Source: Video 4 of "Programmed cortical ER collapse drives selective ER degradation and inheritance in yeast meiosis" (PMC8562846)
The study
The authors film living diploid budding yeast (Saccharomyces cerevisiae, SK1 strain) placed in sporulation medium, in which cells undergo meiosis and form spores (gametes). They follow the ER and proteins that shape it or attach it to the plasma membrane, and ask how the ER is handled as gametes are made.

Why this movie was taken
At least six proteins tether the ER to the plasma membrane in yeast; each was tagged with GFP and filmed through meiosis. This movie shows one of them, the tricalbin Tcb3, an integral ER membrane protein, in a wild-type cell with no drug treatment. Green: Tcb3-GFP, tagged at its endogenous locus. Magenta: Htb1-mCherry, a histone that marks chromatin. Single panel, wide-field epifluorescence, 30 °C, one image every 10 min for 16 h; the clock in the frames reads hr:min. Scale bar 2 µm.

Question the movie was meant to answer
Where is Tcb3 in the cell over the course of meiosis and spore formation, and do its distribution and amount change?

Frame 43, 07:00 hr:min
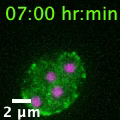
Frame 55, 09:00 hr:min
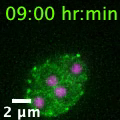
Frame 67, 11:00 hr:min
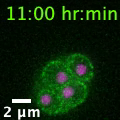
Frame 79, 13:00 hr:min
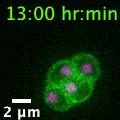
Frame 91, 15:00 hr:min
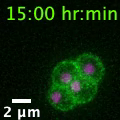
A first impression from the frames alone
Tcb3 is stripped from the mother cortex about two hours before the ascus abruptly compacts. Seen: bright cortical beads are present at 09:30 and absent at 10:00, and they do not return. A hazy margin stays on the left flank through 11:50. By 12:20 it is gone, the ascus outline is lobed, and the spores abut; the notes place this step between 12:00 and 12:10. Known: mother vacuole rupture digests leftover cytoplasm and is followed by compaction. Inference: clearance of the mother may have separate steps, with contact-site ER removed first and the residual mother compartment later losing volume or membrane integrity. Something must keep the emptied mother volume open for two hours. The notes report the same order in the Ist2 movie.

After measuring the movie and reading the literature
Mother remnant shrinks hours after its ER clears
In six of six spore-forming yeast cells that could be followed, the ER patches left in the mother cell disappeared about two to nine hours before leftover fluorescence suddenly brightened between the spores, with a clear shrinkage of the cell measured at that moment in three of the six.

Two limits come first. No movie here marks the mother's plasma membrane or cytosol, so why the mother shrinks is untested. And only one ascus (Video 10) carries a vacuole marker that places lysis before shrinkage.

What is seen in Video 4: Tcb3 beads ring the ascus until 09:40, are mostly gone at 09:50 and absent at 10:00; the bead score falls from 43 to 22 and does not recover. Haze stays on the left flank until 12:00. By 12:10 the haze is gone, the footprint is 7% smaller, one nucleus has moved 0.9 um, and the spaces between spores have brightened (95th percentile 91 to 151). The histone channel is flat, so the camera did not change. The outline was already lobed before this and solidity has no step.

The paper explains the first step: retained tethers vanish as the mother vacuole lyses, in 100 cells (Figs 2 and S2). In Video 10 the Ist2 beads and the vacuole envelope are lost by 08:30 and brightening comes at 12:30. So in that ascus an intact vacuole is not what keeps the mother open, and the first step looks like general digestion, not selective removal of contact-site ER.

Six of six asci in four movies cleared patches first and brightened later, with lags of about 2 h 20, 2 h, 1 h 50, 5 h, 4 h and 9.5 h. The support is uneven. An area step coincides in three (V4, V6, V7 left). V7 right's step is weak and partly reverses, V7 left started shrinking earlier, V10 shows no area step, and two clearance times are by eye. Video 5 never cleared and showed no brightening step, which is consistent but no test.

The mechanism is open. Green and red first rise equally in V10 main, as concentration predicts, but red then fades, green rises more than red in V10's second ascus, and total green rises in V4. Unquenching of GFP or spore overlap may therefore contribute. Retained free GFP is plausible from earlier work.

The nearest paper I opened already says vacuole rupture leads to ascus compaction. What is left is the long, variable delay and the brightening; its primary sources were not read. I rate this a new case of a known kind: a repeated timing detail from six asci, with an untested cause.

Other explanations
1. Ascus rolling, refocus or spore overlap. For: one nucleus jumps 0.9 um, two nuclei merge in projection, total green rises 27%, and Fig. 2A images project only three central slices. Against: the step recurs in 6 asci, mother haze is lost for good in V4, and V6 loses 20% of its area. As sole cause 0.15; as a contributor likely.
2. GFP brightens as an acid ascoplasm is neutralised when the mother membrane fails. For: abrupt; total green rises; green outlasts red in V10 main and rises more than red in V10 lower right (20% v 11%). Against: the initial red rise equals green in V10 main; area falls at the same time in 3 asci. As main cause 0.2. Untested: no pH-insensitive soluble marker.
3. Compaction is the immediate mechanical result of vacuole lysis. Against: 1 ascus with a vacuole marker shows a 4 h gap and 0 of 6 asci did both in one interval. 0.05. A delayed consequence of lysis remains fully possible.
4. Gradual shrinkage with only the brightening abrupt. For: V7 left and right and V10 lose size over many frames. Against: V4 and V6 have one-frame area steps. 0.2.
5. Mother membrane rupture with wall recoil, versus slow water loss through an intact membrane: cannot be told apart here.
6. Handling or pressure event. Against: two asci in each of V7 and V10 brighten at different times. 0.05.

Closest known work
Nearest: PMC10890087, 2024 review (opened by passages). It says spore maturation 'involves the rupture of the mother cell vacuole, leading to digestion of incompletely developed spores and compaction of the ascus'. Same events in the same order. Left as new: only the single-cell delay, its spread (about 2-9.5 h in 6 asci) and the inter-spore brightening. Its cited primary papers [35,36] were not read and may contain the timing.
PMC8562846 (source; opened): same step 1 and its mechanism; no second step.
PMC6711709 (opened by passages): pore complexes and aggregates vanish at vacuolar lysis (Nup170, n = 141); free GFP resists vacuolar proteases; no compaction in those passages.
PMC6993124 (opened by passages): vacuole rupture and autolysis of the mother; no compaction timing.
PMC2743993 (opened by passages): leaked GFP is retained in the ascal cytoplasm of wall mutants at 20 h; no compaction.
PMC3213374 is not in the open collection.

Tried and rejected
Exposure or display change: rejected (flat red and background). Duplicate frames: none. First connected-component masks merged overlay lettering; discarded. Solidity gave no step in Video 4. ROI area in V10 gave no step in green (4104 to 4111 px), with neighbours filling the circle; the radius measure is noisy and contaminated (red 32.0 to 29.5, green 35.0 to 34.0 px, much of the fall earlier). V6 bead score has no sharp step (about 40 to 31 over frames 50-56), so its clearance time is by eye. V10 lower-right clearance was not measured. V5 was measured every third frame; its area fell late as it drifted toward the frame edge. V22 too faded. Not run, because the movie limit was reached: V11, a third Ist2 movie.

